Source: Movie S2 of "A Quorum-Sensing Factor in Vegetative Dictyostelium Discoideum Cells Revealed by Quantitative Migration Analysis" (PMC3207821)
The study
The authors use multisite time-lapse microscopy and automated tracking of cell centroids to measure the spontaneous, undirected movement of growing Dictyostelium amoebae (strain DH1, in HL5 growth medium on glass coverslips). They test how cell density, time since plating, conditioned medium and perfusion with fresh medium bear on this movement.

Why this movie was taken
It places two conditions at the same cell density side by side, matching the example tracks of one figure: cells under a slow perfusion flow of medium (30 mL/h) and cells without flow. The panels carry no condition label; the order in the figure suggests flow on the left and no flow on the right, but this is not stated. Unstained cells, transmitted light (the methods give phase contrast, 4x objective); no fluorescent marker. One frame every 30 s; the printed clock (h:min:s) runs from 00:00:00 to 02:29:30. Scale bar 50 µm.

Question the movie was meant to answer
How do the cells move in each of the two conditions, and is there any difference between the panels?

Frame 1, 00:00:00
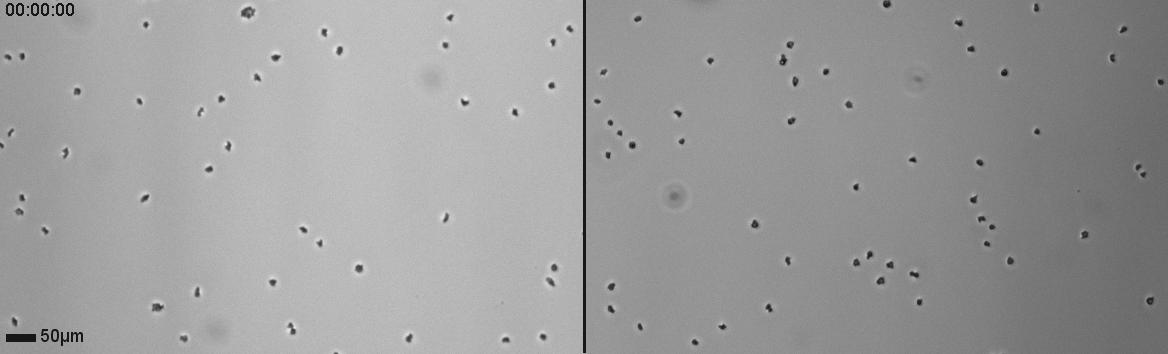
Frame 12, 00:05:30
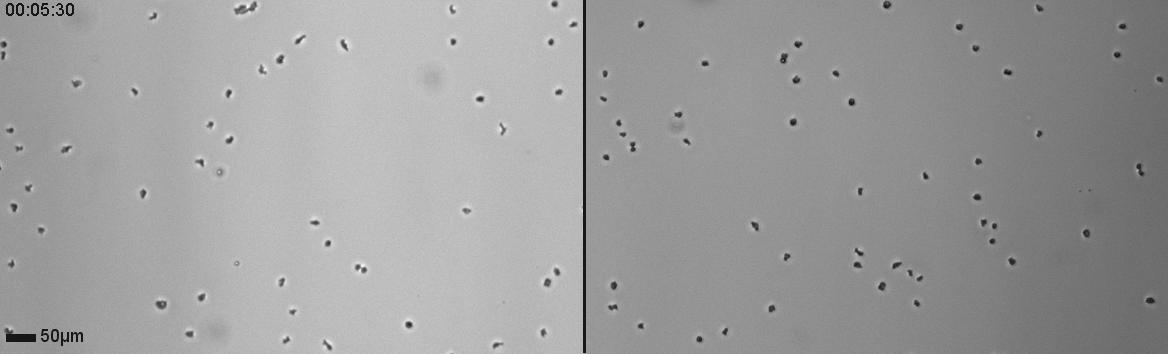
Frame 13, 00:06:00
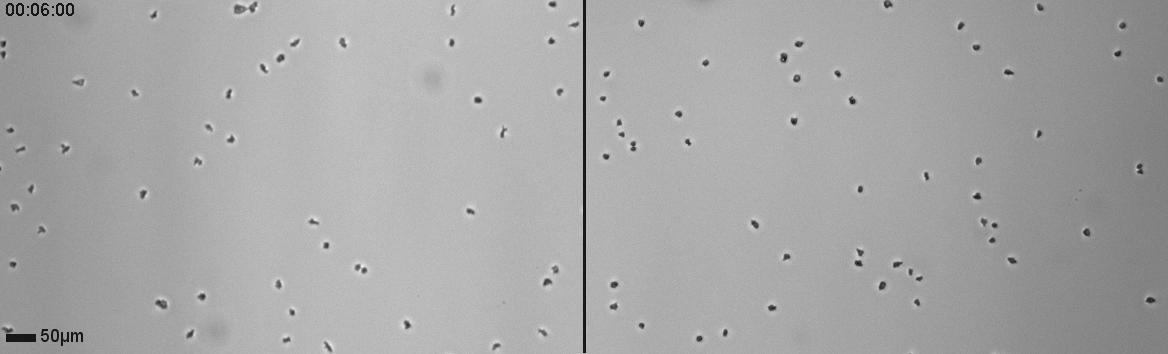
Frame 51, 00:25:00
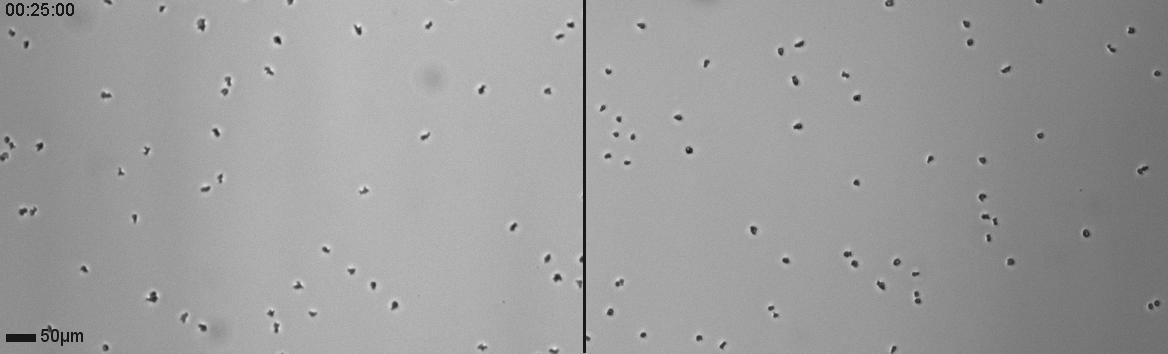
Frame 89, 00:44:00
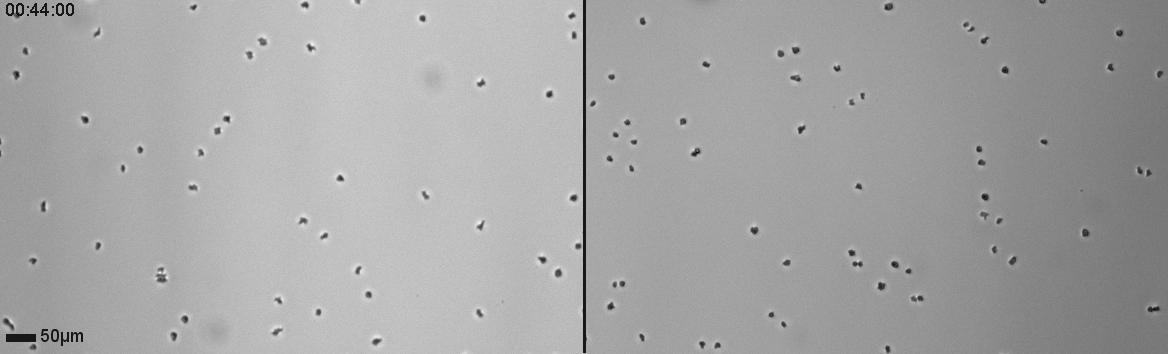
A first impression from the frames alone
Slow cells look confined to a home patch rather than just slow. In the close-ups, the isolated cell near the middle keeps changing outline for 2.5 h. Yet it stays within roughly 15 µm and ends about 10 µm from its start. Four other cells there that I can match end roughly 5 to 25 µm from their starts. The notes give about 7 µm net and about 25 µm path per 10 min for a typical right-hand cell. If successive 10 min displacements were independent, 7 µm would grow to about 27 µm in 150 min, so several cells fall short. The notes describe right-hand cells as keeping almost no memory of heading, but these positions suggest something stronger: steps that tend to be undone. Inference: the rear may stay anchored at one adhesion patch while fronts are extended and pulled back, or cells may prefer glass they have already coated. The main confounder is centroid jitter from reshaping, which inflates short displacements and imitates confinement. The sample is small and comes from one region.

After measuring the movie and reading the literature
Slow amoebae drift freely after brief back-steps
The slow right-hand amoebae stay near their starting points because they drift slowly and often undo a move within about 2 to 5 minutes, with no sign of a tight home patch, and the source paper already plots this brief back-stepping.

The question was whether the slow Dictyostelium cells of the right panel are held near a home spot or are merely slow. What cannot be tested comes first: at 4x the contact with the glass is invisible, so no anchoring mechanism is tested; loose confinement over about 12 µm is barely detectable; and no second movie repeats the condition.

I tracked cells through all 300 frames and removed stage jitter with a speck on the glass. The named cell does end 8 µm from its start, straying 20 µm at most, and keeps changing outline. But the 26 right-hand cells followed almost throughout end 2 to 75 µm away.

The decisive test is whether spread keeps growing. MSD/4t peaks at 3 min (2.9 µm²/min), is 2.5 at 20 min and 2.3 at 100 min; in the full-length cells it is 2.1 at 10 min and 2.2 at 100 min. Only 2 of 26 cells have a strongly sublinear MSD; free simulated cells give 11%, cells held to 6 µm 61%. Against paths with their 10 min pieces randomly turned, 1 of 26 has an unusually low net displacement.

Some measurements lean the other way. The median exponent is 0.90, 15 of 26 cells fall from 10 to 40 min, the ensemble exponent at 30-60 min is 0.76 with an interval including 1, and the slowest third falls to 0.8-0.9 of its 10 min value. Slow cells chosen on the first half spread linearly in the second. A tight patch is not supported; weak, loose confinement in some cells is not excluded.

The first reader's other claim, that steps tend to be undone, is right for a few minutes. Velocity at 2-4 min is anticorrelated in 61 of 66 right tracks and 28 of 55 left ones. Adjacent 5 min moves reverse 55.5% of the time, but 50% when separated by 5 min. Correlated reshaping of the outline explains about half of the overshoot in a fit, so true retraction and centroid swing are not separated.

The source paper reports this. Fig. 1D shows the MSD/t overshoot, larger in slower cells, then a plateau; Fig. 1F the negative autocorrelation. Its text describes retraction after two minutes and normal long-time diffusion. Fig. 3C has equally slow diffusion in conditioned medium. Supplementary figures could not be opened. Footprint attraction is known in other cells. What is left is a longer lag range and a null result for tight confinement.

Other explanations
1. Tight home patch (about 6 µm) as the rule: about 3%. Against: 2 of 26 cells with exponent below 0.5 where 61% are expected; 15 of 26 falling where 99% are expected. For: single cells such as the named one rank low in net displacement (0.11), but no more often than chance.
2. Loose self-confinement (10 to 15 µm), for example on glass already coated, in the slowest cells: about 9%. For: normalised MSD/t of the slowest third 0.80-0.90 at 60 min (sem 0.10 to 0.13), and median exponent 0.90. Against: most of the fall is over by 20 min; reversals after a 10 min gap are not significant in that third (0.533 [0.494,0.575]); choosing cells by their own 10 min motion biases the ratio; the split-half choice is flat. The median 0.90 lies nearer the free simulation (0.98) than the 12 µm one (0.72).
3. About how the back-step arises, a separate question: outline reshaping that swings the centroid without body movement. Not excluded, perhaps 35%. For: a persistent walk plus correlated centroid noise (fitted 2.0 µm, 4.1 min) halves the misfit of a plain persistent walk (0.029 against 0.058). Against: it gives only half the overshoot (peak 1.08 of the 20 min value, against 1.16). Retraction of a front and reshaping are hardly distinct in a centroid. White or stage noise is excluded: MSD/t is lowest at 0.5 min, and the overshoot survives speck correction.
4. Crowding or division holding cells: some tracks cross a division; not tested separately and not needed.

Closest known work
PMC3207821 (source, opened): the nearest. Same cells, same overshoot, reversal and linear long-time MSD. What is left beyond it is only a longer lag range (to 100 min), per-cell counts and a null result for tight confinement.
PMC8257581 (opened by passages): cells attracted to their own footprints, with polarity reversals and subdiffusive 2D trajectories; a model for a home patch in other motile cells; clear subdiffusion is not seen here.
PMC2444018 (opened by passages): vegetative Dictyostelium Ax2 in buffer, MSD and velocity autocorrelation over 40 min; two-exponential decay and superdiffusion, no negative peak in the passages read.
PMC2581918 (opened by passages): vegetative cells show elongation, rotation and oscillation of shape; 2.5 to 3.5 min periods are given for starved cells; a possible shape basis for the back-step.
PMC2358978 (title and abstract opening only): persistent motion of isolated Dictyostelium.

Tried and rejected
Saturating MSD: not found in all right tracks or in full-length ones. Low net displacement, Rg or maximum distance against rotated blocks of 3, 5, 10 and 20 min: mean ranks 0.40-0.42, 0.43-0.44, 0.47-0.51 and 0.51-0.55; the deficit appears only with blocks short enough to cut the 2-5 min reversal. Per-cell exponents and MSD/t falls against free and held simulations: near free. Reversals across 5 and 10 min gaps: none. Slow subsets by 30 s speed, 10 min rms and split halves: no clear confinement. Binary centroids and uncorrected stage: overshoot unchanged. Frozen or exactly repeated frames: none. Corrected from my first version: the left panel lacks the overshoot only as an average. Per cell, 24 of 55 left tracks, and 13 of 23 full-length ones, show it, so the back-step is not confined to the right panel.

